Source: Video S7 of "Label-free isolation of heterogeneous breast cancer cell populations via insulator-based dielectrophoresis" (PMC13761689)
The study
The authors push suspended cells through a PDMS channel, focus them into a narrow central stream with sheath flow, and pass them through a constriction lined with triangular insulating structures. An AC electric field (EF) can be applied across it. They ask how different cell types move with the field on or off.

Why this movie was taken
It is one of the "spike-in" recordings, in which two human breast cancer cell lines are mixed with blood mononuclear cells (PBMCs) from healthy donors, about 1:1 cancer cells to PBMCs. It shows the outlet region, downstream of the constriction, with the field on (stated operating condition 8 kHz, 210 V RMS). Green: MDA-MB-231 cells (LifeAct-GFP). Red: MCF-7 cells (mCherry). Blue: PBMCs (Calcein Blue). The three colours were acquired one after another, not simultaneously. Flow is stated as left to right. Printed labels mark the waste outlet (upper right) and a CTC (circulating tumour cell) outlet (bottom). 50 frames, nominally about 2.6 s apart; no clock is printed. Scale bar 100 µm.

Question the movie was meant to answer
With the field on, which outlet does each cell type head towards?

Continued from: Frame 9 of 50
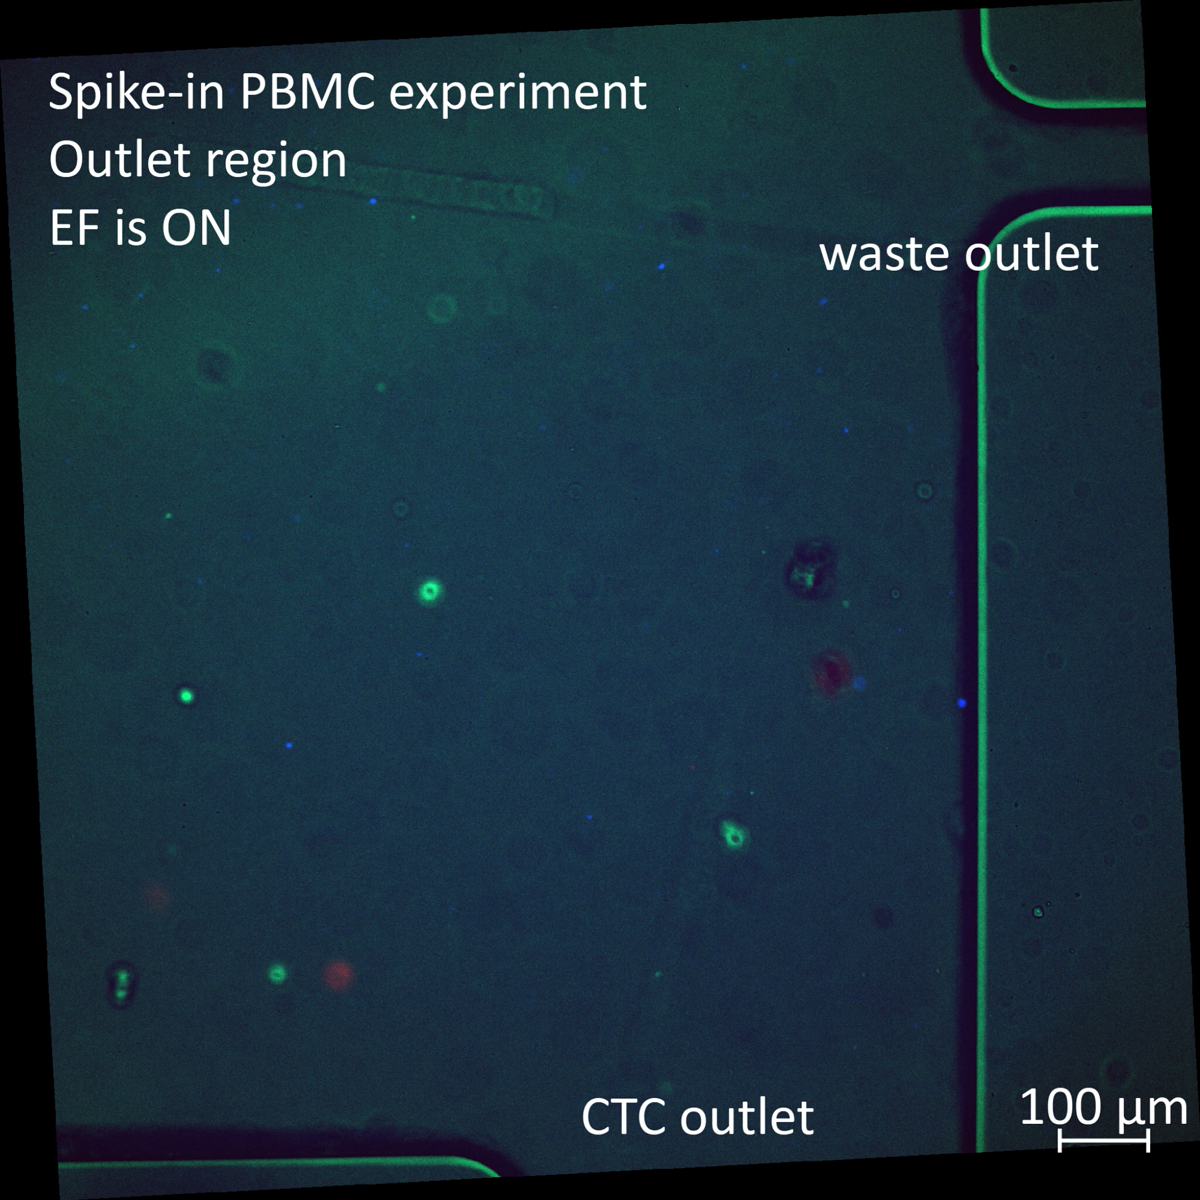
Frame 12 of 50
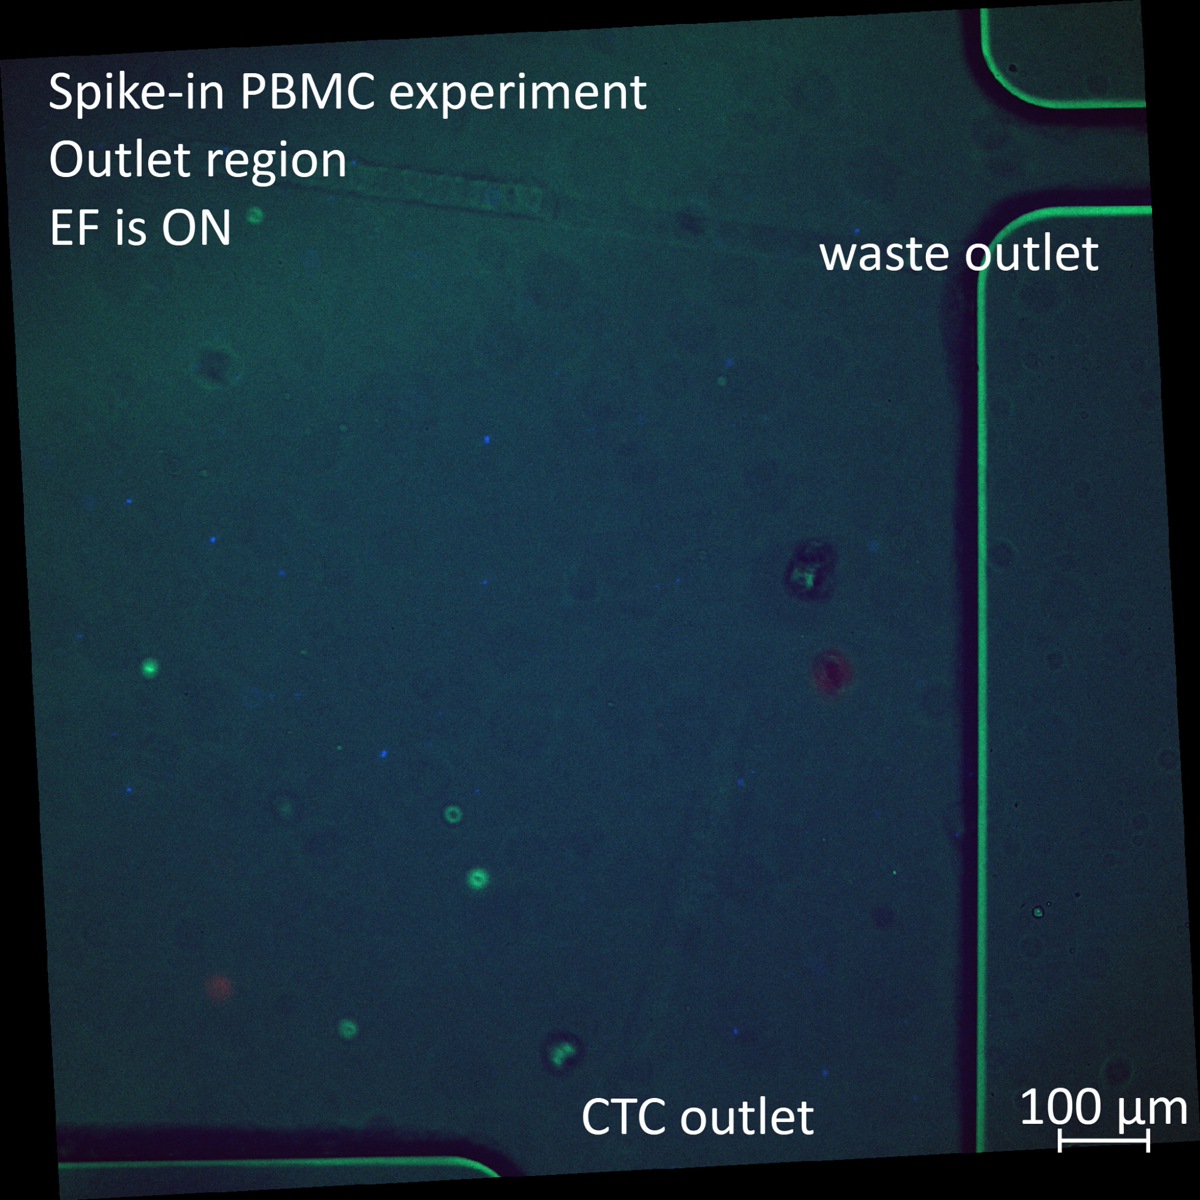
Flow is carrying cancer cells of both lines toward the CTC outlet, and an MCF-7 cell has now been caught inside it. One frame ago an intensely mCherry-positive cell sat in the outlet's throat, and it is now gone, almost certainly washed out, though its path was not followed. A few GFP cells came first, then dim mCherry cells, and now a mainly GFP batch: several compact, ring-like probable MDA-MB-231 cells on the CTC side and a dark-haloed doublet of uncertain identity at the outlet mouth.

Separation is still leaky. A GFP cell about 18 µm wide, filled and split by a darker line, lies well toward waste. It is probably a weakly displaced MDA-MB-231 cell and is placed to leave by the waste outlet, because in the companion field-off recording cells entering even closer to the CTC side bend into waste. Two Calcein Blue points lie near the CTC mouth. PBMCs are also spread widely with the field off, so their scatter owes more to the focusing and the flow than to the field.

Clarification: because streamlines bend toward the CTC outlet, the mid-chamber cells in frame 9 may still have left there, although their different starting streamlines remain evidence of unequal displacement.

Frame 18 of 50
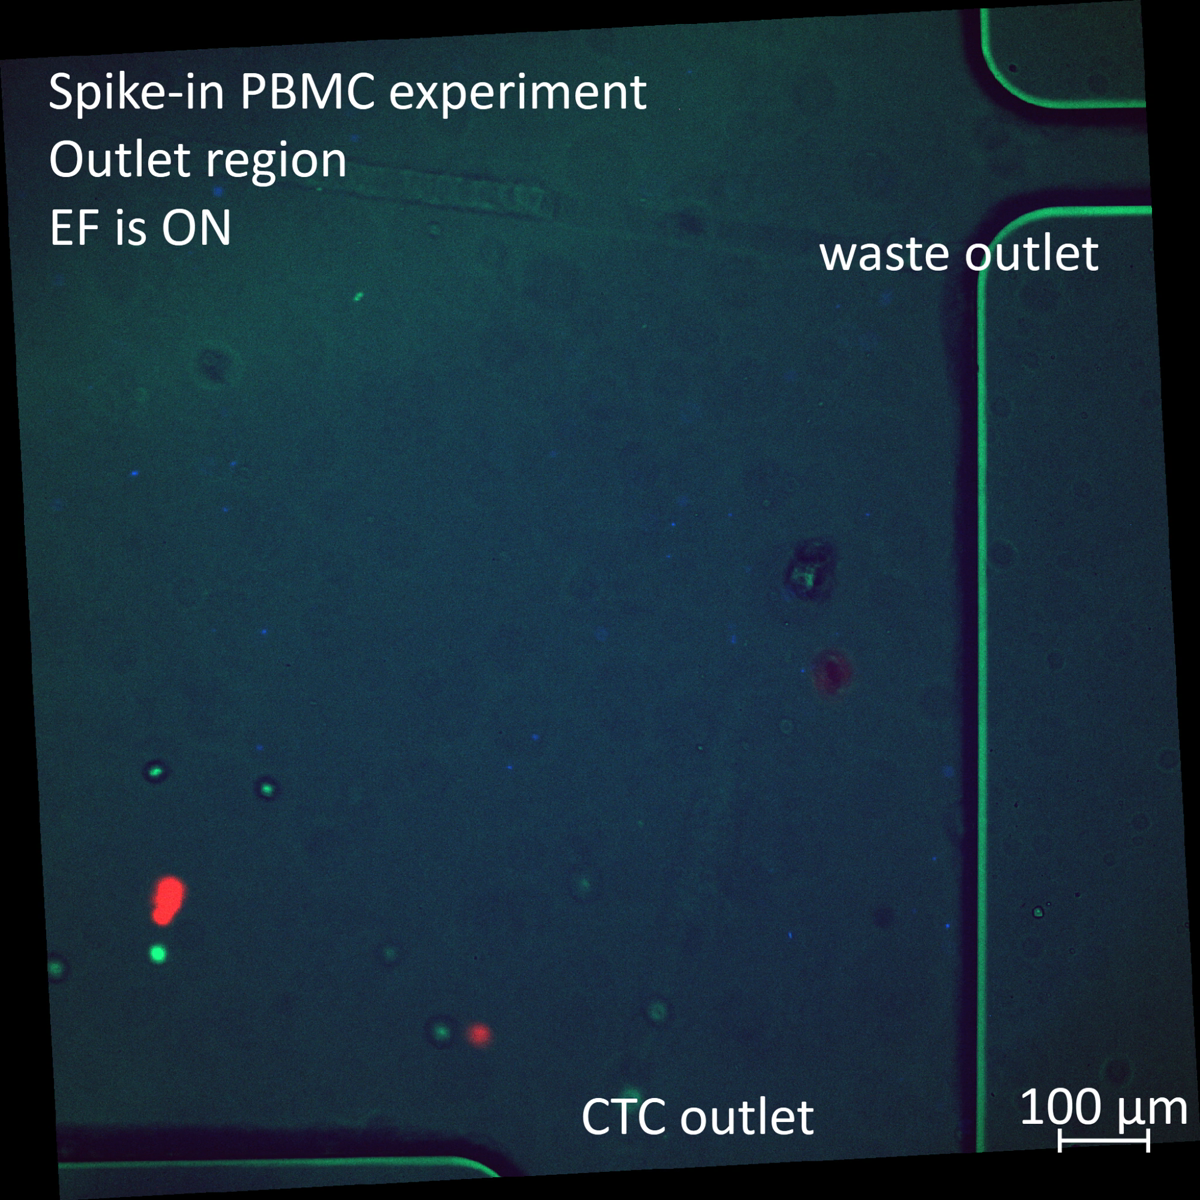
Cancer cells of both lines have arrived together after a sparse interval, mainly along the CTC-side band. An earlier batch put an MCF-7 cell at the CTC mouth, then the chamber almost emptied to a few faint GFP rings before refilling. The spacing so far looks like chance arrival of well-scattered cells, and trapping upstream, which is out of view, is not needed to explain it.

The new arrival is a lobed, intensely mCherry-positive MCF-7 group about 50 µm long, probably two or three cells held by residual E-cadherin junctions; saturation may inflate its size. Dielectrophoretic force grows with volume faster than viscous drag, so such groups could be displaced more than single cells, yet this one shares the band with a compact GFP-bright cell, probably MDA-MB-231. Further along, a dark-haloed cell lies beside an mCherry cell and could be the same cell in separate exposures.

Calcein Blue points are absent from the upstream part of this band and lie mostly on its waste side, favouring separation, but a few near the outlet wall reach the CTC half. A small GFP signal toward waste is probably a fragment.

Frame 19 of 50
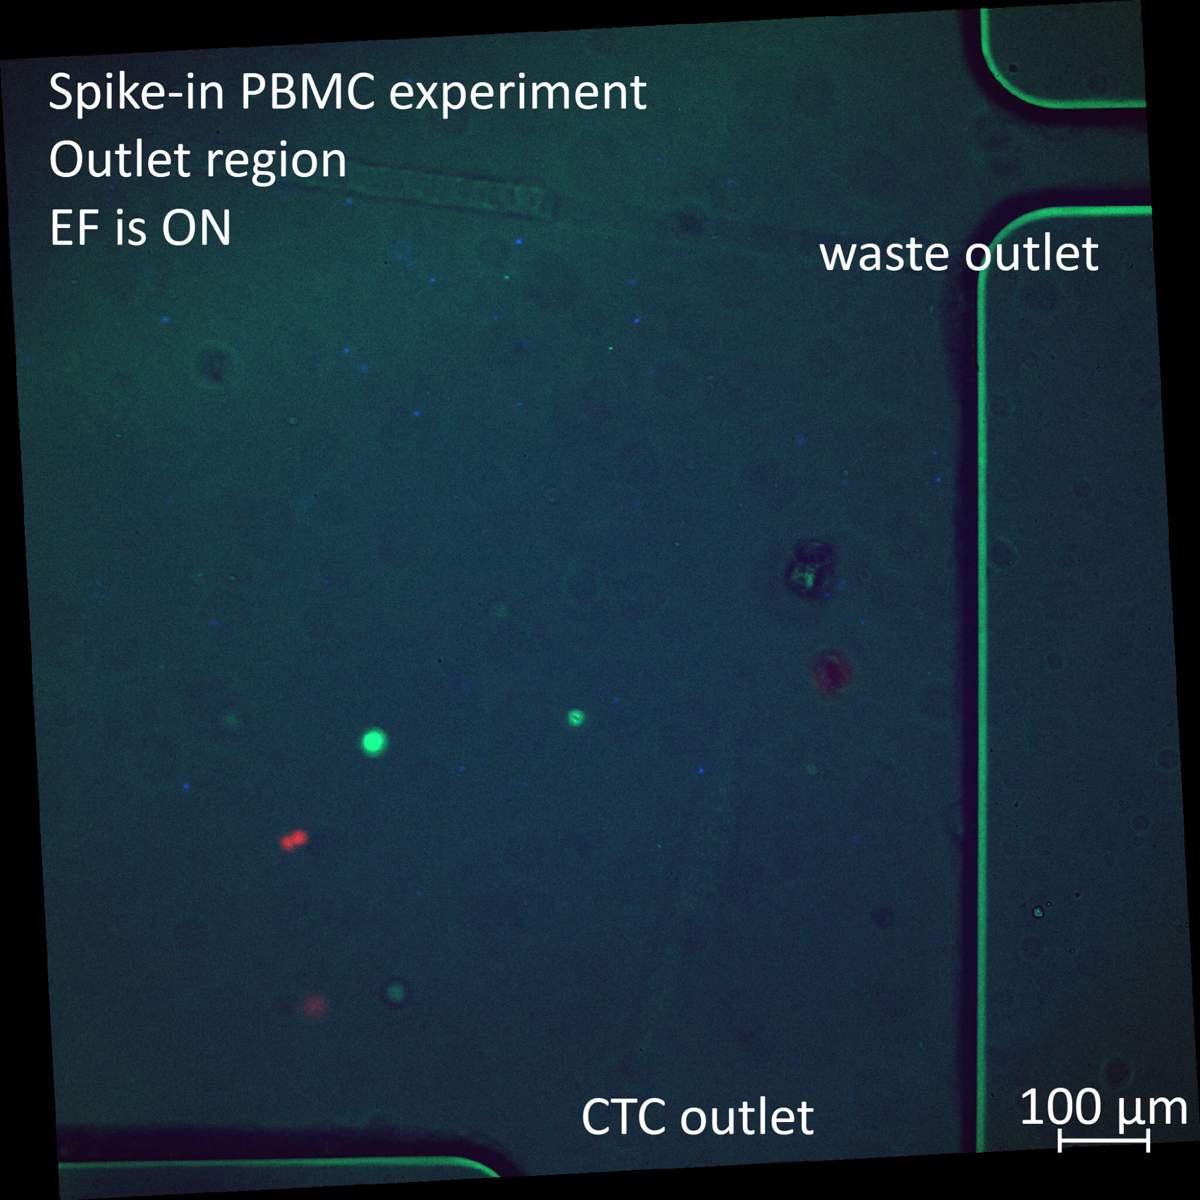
Flow has replaced the group with a new one, and the PBMCs separate from most cancer cells about as clearly as in frame 9. More than a dozen Calcein Blue points, small enough for lymphocytes, lie in the waste-side half, with only a few among the cancer cells. This is the pattern expected if smaller, smoother PBMCs were displaced less upstream. In the companion field-off recording PBMCs also spread around the waste outlet, so their place here is mostly where flow alone puts them; the cancer cells are the ones that have moved.

The cancer cells keep to the CTC-side half, but two GFP-bright cells, probably MDA-MB-231, travel nearer mid-chamber than the MCF-7 cells. Modestly unequal displacement is possible, but so few cells prove little. One two-lobed mCherry signal, about 30 µm long, is probably an adhering MCF-7 pair.

Correction: the haloed GFP cell now lies downstream of its mCherry neighbour, the reverse of frame 18, so separate exposures of one cell cannot readily explain both pairings.

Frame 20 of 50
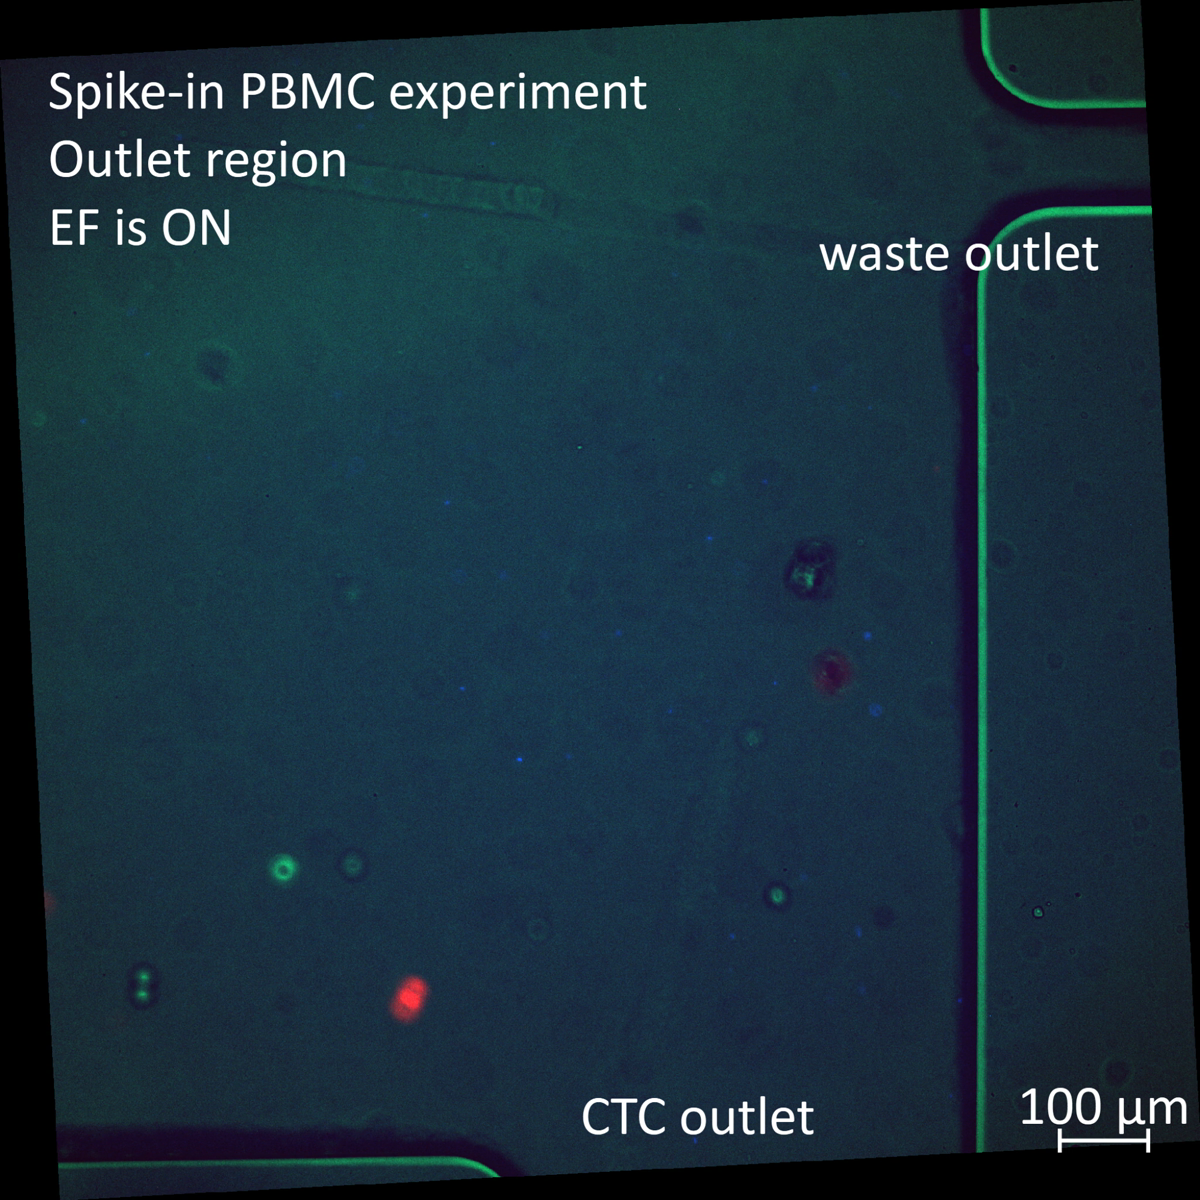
Flow has brought in another mixed group of cancer cells, but the clear PBMC separation of the previous frame has not held. Several Calcein Blue points now lie beside the outlet wall and at the CTC mouth, so some probable PBMCs are approaching the wrong exit. Weak deflection or imperfect focusing could put them there, although the faintest may be debris.

The cancer cells again keep mainly to the CTC side. A bright GFP ring about 25–30 µm across, probably an MDA-MB-231 cell, perhaps with cortical LifeAct, travels waste-side of a broad mCherry-positive MCF-7 group, probably an adhering pair. An upstream dark-haloed doublet is similar in overall length to that group, so it could be the same pair in another exposure rather than two MDA-MB-231 cells.

The visible CTC opening is about five times wider than the waste opening, yet in the companion field-off recording cells in the waste-side half still bend into the waste outlet. Frame 19's waste-side PBMCs were therefore probably bound for waste, and only those near mid-chamber are in doubt.

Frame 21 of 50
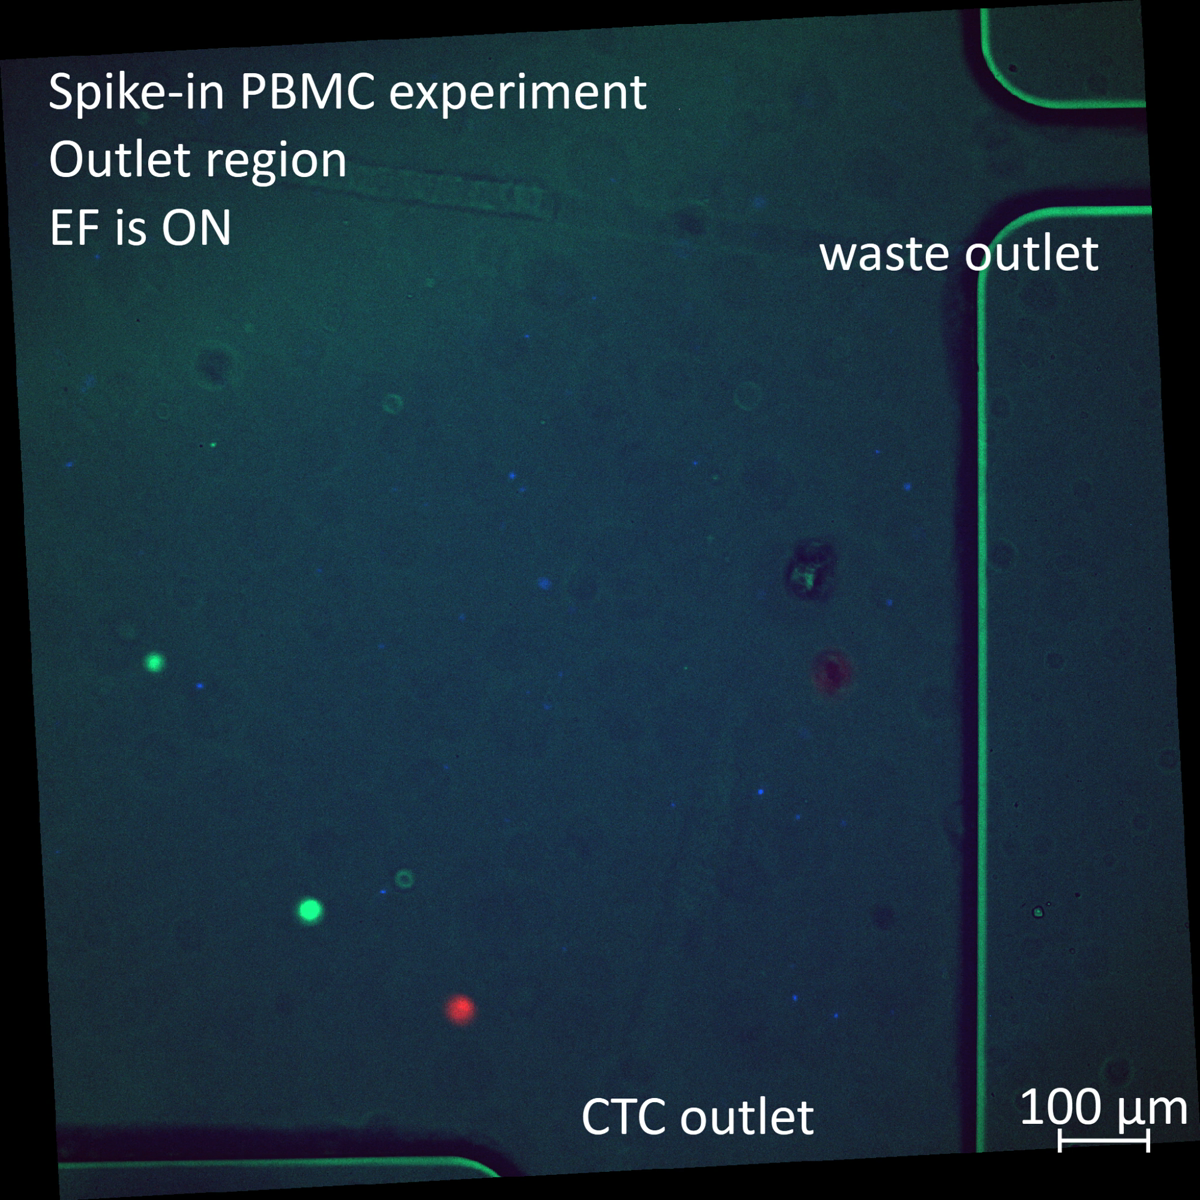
Flow has replaced the group again, and this frame carries the clearest MDA-MB-231 cells in recent notes. Two cells are filled with LifeAct-GFP rather than outlined by it. The larger and brighter, about 30 µm across, travels in the CTC-side band near a single round MCF-7 cell. The smaller, about 20 µm, enters nearer mid-chamber. That is the order expected if dielectrophoretic displacement rises with cell size, but brightness inflates apparent size, and two cells prove little.

PBMCs remain mixed. Most Calcein Blue points lie mid-chamber or toward waste, but one lies among the cancer cells and two approach the CTC mouth, so some may contaminate that outlet.

Correction: these filled cells make the faint, hollow GFP rings, including one in this CTC-side band and two toward waste, less secure as MDA-MB-231, since refraction or defocus could outline an unlabelled cell; my reading of earlier rings as cortical F-actin was too confident.

